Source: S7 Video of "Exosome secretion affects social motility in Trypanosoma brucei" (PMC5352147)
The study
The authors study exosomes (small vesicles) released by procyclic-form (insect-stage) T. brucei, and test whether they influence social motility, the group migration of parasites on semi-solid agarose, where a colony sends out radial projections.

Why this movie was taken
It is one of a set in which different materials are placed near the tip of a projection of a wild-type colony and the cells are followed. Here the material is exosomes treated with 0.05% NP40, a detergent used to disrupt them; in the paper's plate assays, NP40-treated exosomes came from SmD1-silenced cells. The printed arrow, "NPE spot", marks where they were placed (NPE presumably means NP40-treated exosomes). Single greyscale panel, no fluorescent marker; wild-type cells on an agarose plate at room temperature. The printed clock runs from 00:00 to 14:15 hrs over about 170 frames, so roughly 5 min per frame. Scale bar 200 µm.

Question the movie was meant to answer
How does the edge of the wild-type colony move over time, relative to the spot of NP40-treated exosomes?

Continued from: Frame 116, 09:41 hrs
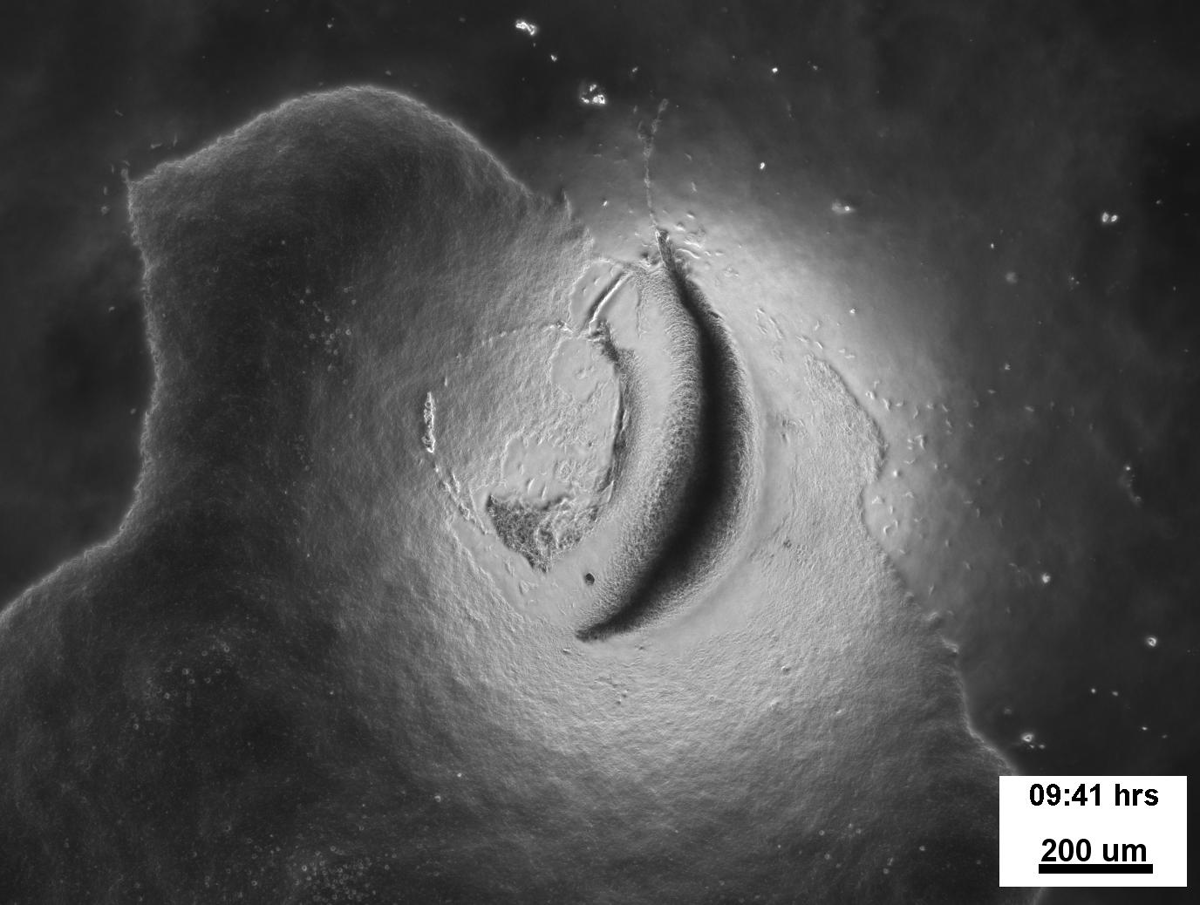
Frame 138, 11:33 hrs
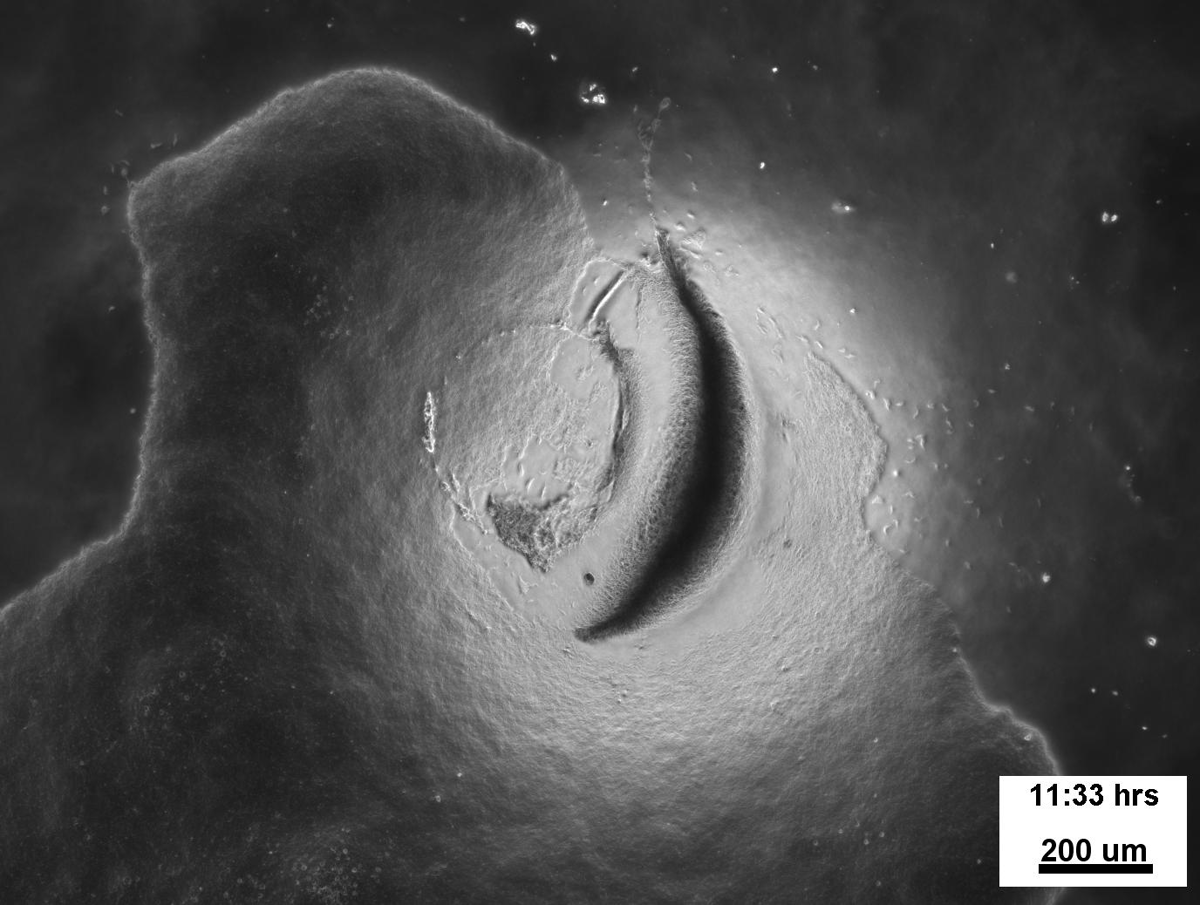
The colony still creeps outward where its film edge can move, and the shoulder now ends in a smooth, rounded edge against the inner ridge's tip-side end. The notch with spiky lobes persists until about 10:37, then fills as the shoulder gains up to about 50 µm. The lobes were therefore probably small groups of cells wetting new agarose ahead of the front, with film tension later evening out the margin. The crest rises another 30 µm or so, past the spot, while the outer corner and flank stay fixed, as pinning would predict.

Beyond the spot, the leading corner bulges outward by roughly 60–80 µm, mostly after 10:37, while the bay beside the outer ridge hardly moves. The rim bends toward a larger debris particle, touches it by about 10:57 and has passed it by 11:33, so wetting again probably helped after cells had begun to push there. Cells thus spread partly away from the treated material instead of closing in on it, which weakens attraction further.

Inside the spot, the central smooth patch shrinks slightly, so cells are not retreating from the marked point. Continued contact still argues against repulsion of the colony.

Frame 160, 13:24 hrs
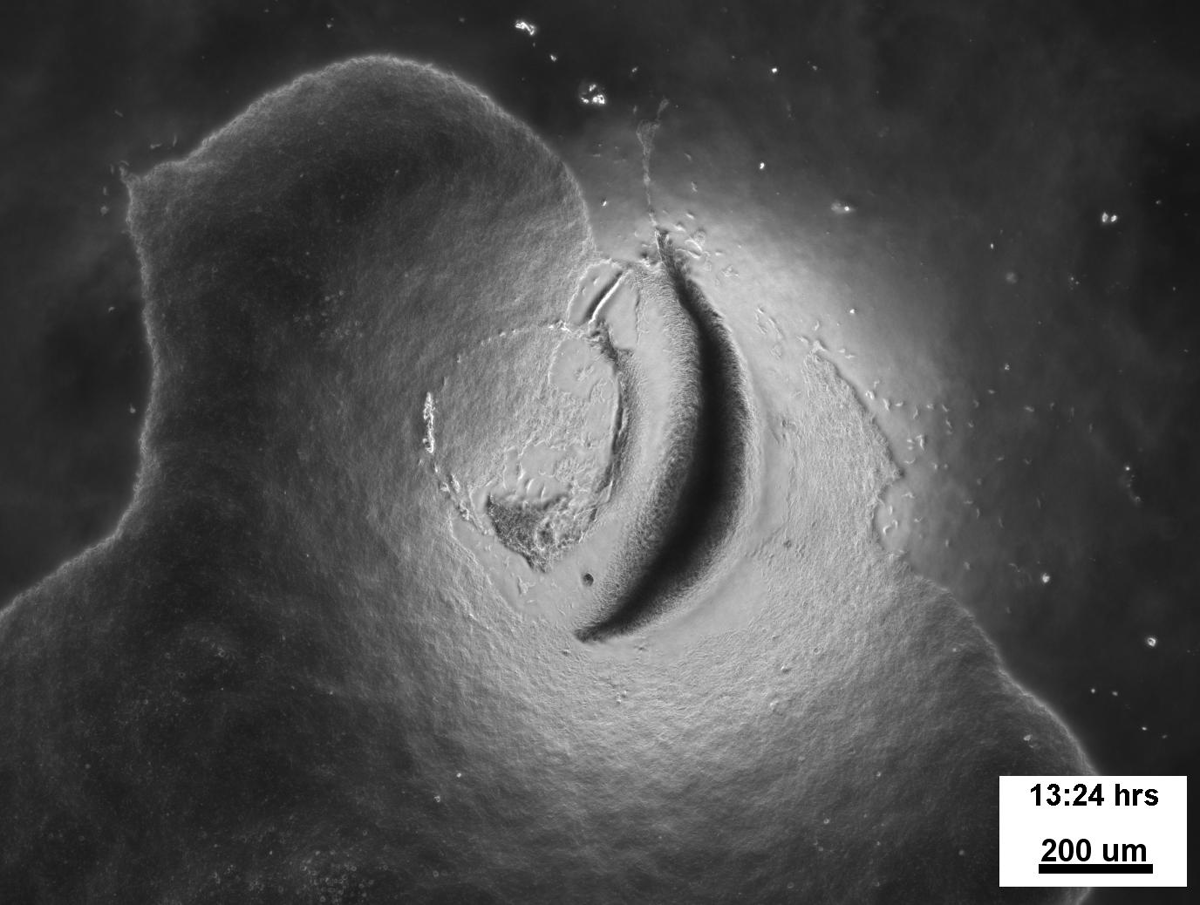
The colony is still creeping outward at about 0.2–0.5 µm/min, most on its far side beyond the NPE spot. There the leading corner moves out by about 40–50 µm, fairly steadily. Its irregular rim straightens, as expected if cells fill concave stretches and film tension smooths the edge. Farther along the outer ridge, a lobe advances about 25 µm, but the bay beside it stays open even as its mouth narrows. Earlier pockets closed quickly, so this bay is probably held by an agarose or drop feature, or has too little fluid to fill.

At the finger, the crest rises about 20 µm and the shoulder gains 20–30 µm, making a fuller dome. The outer corner persists as a sharper point beside a shallow dip, strengthening the pinned-rim explanation.

Inside the spot, the smooth patches neither clearly spread nor fill. Cells still hug the treated material without visible repulsion, yet advance elsewhere too; neither pattern demonstrates attraction.

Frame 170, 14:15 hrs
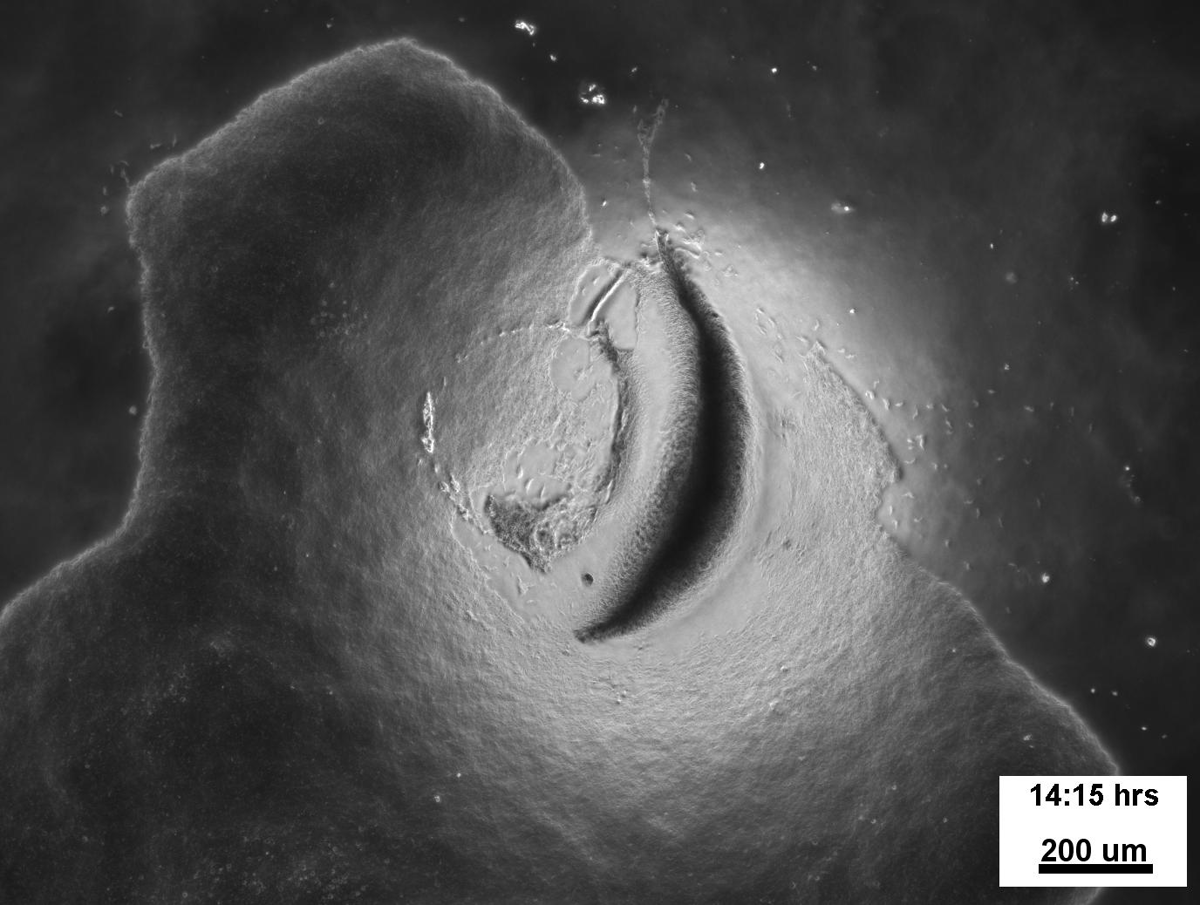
The colony's last visible move is another local push at the finger, again past the NPE spot. The rounded crest sharpens into a peak, rising about 30 µm and shifting roughly 60 µm toward the spot's side, while the shoulder below barely advances and looks straighter. Crowded cells are probably pressing on one weak stretch of the film's rim, as in the earlier short-lived peaks. The outer corner alternates between pointed and blunt, and the dip beside it fills by about 13:34 but reappears briefly near 14:05. Cells therefore seem to jostle the rim there without moving it on, which fits a pinned edge.

The outer flank stays fixed while the texture behind it keeps changing, which fits motile cells rearranging inside a held boundary. Beyond the spot, the leading corner gains another 30–40 µm, and the bay stays open.

Over 14 h, cells surrounded the treated material and filled most of the marked spot without visible repulsion of the colony, though a small area at the marked point is still uncovered. Attraction remains unproven: later advances were largely directed past or away from the spot, and no untreated comparison appears here.

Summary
Procyclic *T. brucei* spread here as a crowded, motile community in a thin fluid film. Cells probably press outward while surface tension and pinning shape the rim; in other work, cells inside projections swim in all directions, without bias along the migration (PMC7987620). At 00:00 the colony body already reached the near side of the NPE spot, and a narrow finger pointed past it. By 01:46 the finger had joined neighbouring cell-bearing film and the enclosed pockets had closed, giving a broad front; film coalescence probably contributed. By 01:51 film had entered the spot, leaving two smooth patches of uncovered agarose. By 03:22 the colony was beginning to wrap the spot, while the outer flank had drawn in. By 05:59 cell-bearing film lined much of the far side. Spreading then slowed, mostly below 1 µm/min, apart from local steps where the far rim met debris particles. From 05:59 to 14:15 the finger became a dome that advanced mainly past the spot, while the far front's leading corner kept moving outward. Over 14 h the crest gained about 230 µm and the far front about 700 µm. The outer corner hardly moved, consistent with pinning. Over this time cell division may also have added cells.

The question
The movie answers partly. The edge moves toward, into and around the NP40-treated exosomes, with no visible turning away or retreat of the colony. Compare 00:00 with 01:51 for entry, 03:22 and 05:59 for the wrapping, and 14:15 for contact maintained. One exception is local: a patch at the marked point stays uncovered, shrinking from about 15,000 µm² near 02:06 to 5,000 µm² by 14:00; dry or raised gel or residual material could explain it. In the paper's movie with intact exosomes, by contrast, the sheet first joins outlying cells and then draws back, its share of a much smaller field falling from about 0.6 to 0.2 by 06:48. In the movie with heat-damaged exosomes, the colony crosses the spot within about 3 h. This movie resembles the heat-damaged case, as expected if NP40 removed a repelling activity. Attraction is not established: film joining and drop-wetted agarose could explain the early approach, later advances went largely past or away from the spot, and a wild-type projection in another of the paper's movies advances at about 1.3 µm/min with no spot marked. The colony also touched the spot from the start, and a matched test with NP40 alone is still needed.

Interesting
1. The outer flank retreats by about 20–40 µm by 03:22, starting near the tip in the first 75 min, then stays fixed as the opposite side expands. Cells or fluid may be drawn across the finger. The retreat is clear; its cause is uncertain. Tracking sparse fluorescent cells and inert beads would separate migration from fluid flow.

2. The ridge's coarse grain changes between frames as fast as the colony's texture, and a thin strand runs out from the ridge's tip-side end, faint by 01:51, longer by 03:22, forked and broadened by 11:33. Motile cells were probably lodged on the ridge from the start and may file out along a groove; in the heat-damaged movie, single cells visibly line a groove before film follows. Confidence is moderate. Labelled cells at higher magnification, with and without scratched agarose, would test this.

3. Bright, rounded puncta are rare inside the colony at 00:00, multiply from about 00:50, peak between about 02:20 and 03:20, gather into clusters, and are much sparser by 11:33. They could be rounded or clumped cells that disperse, or droplets that merge; a focus change could also hide some. The rise and decline are clear, their identity unknown. Focal stacks with DNA and viability dyes would identify them.

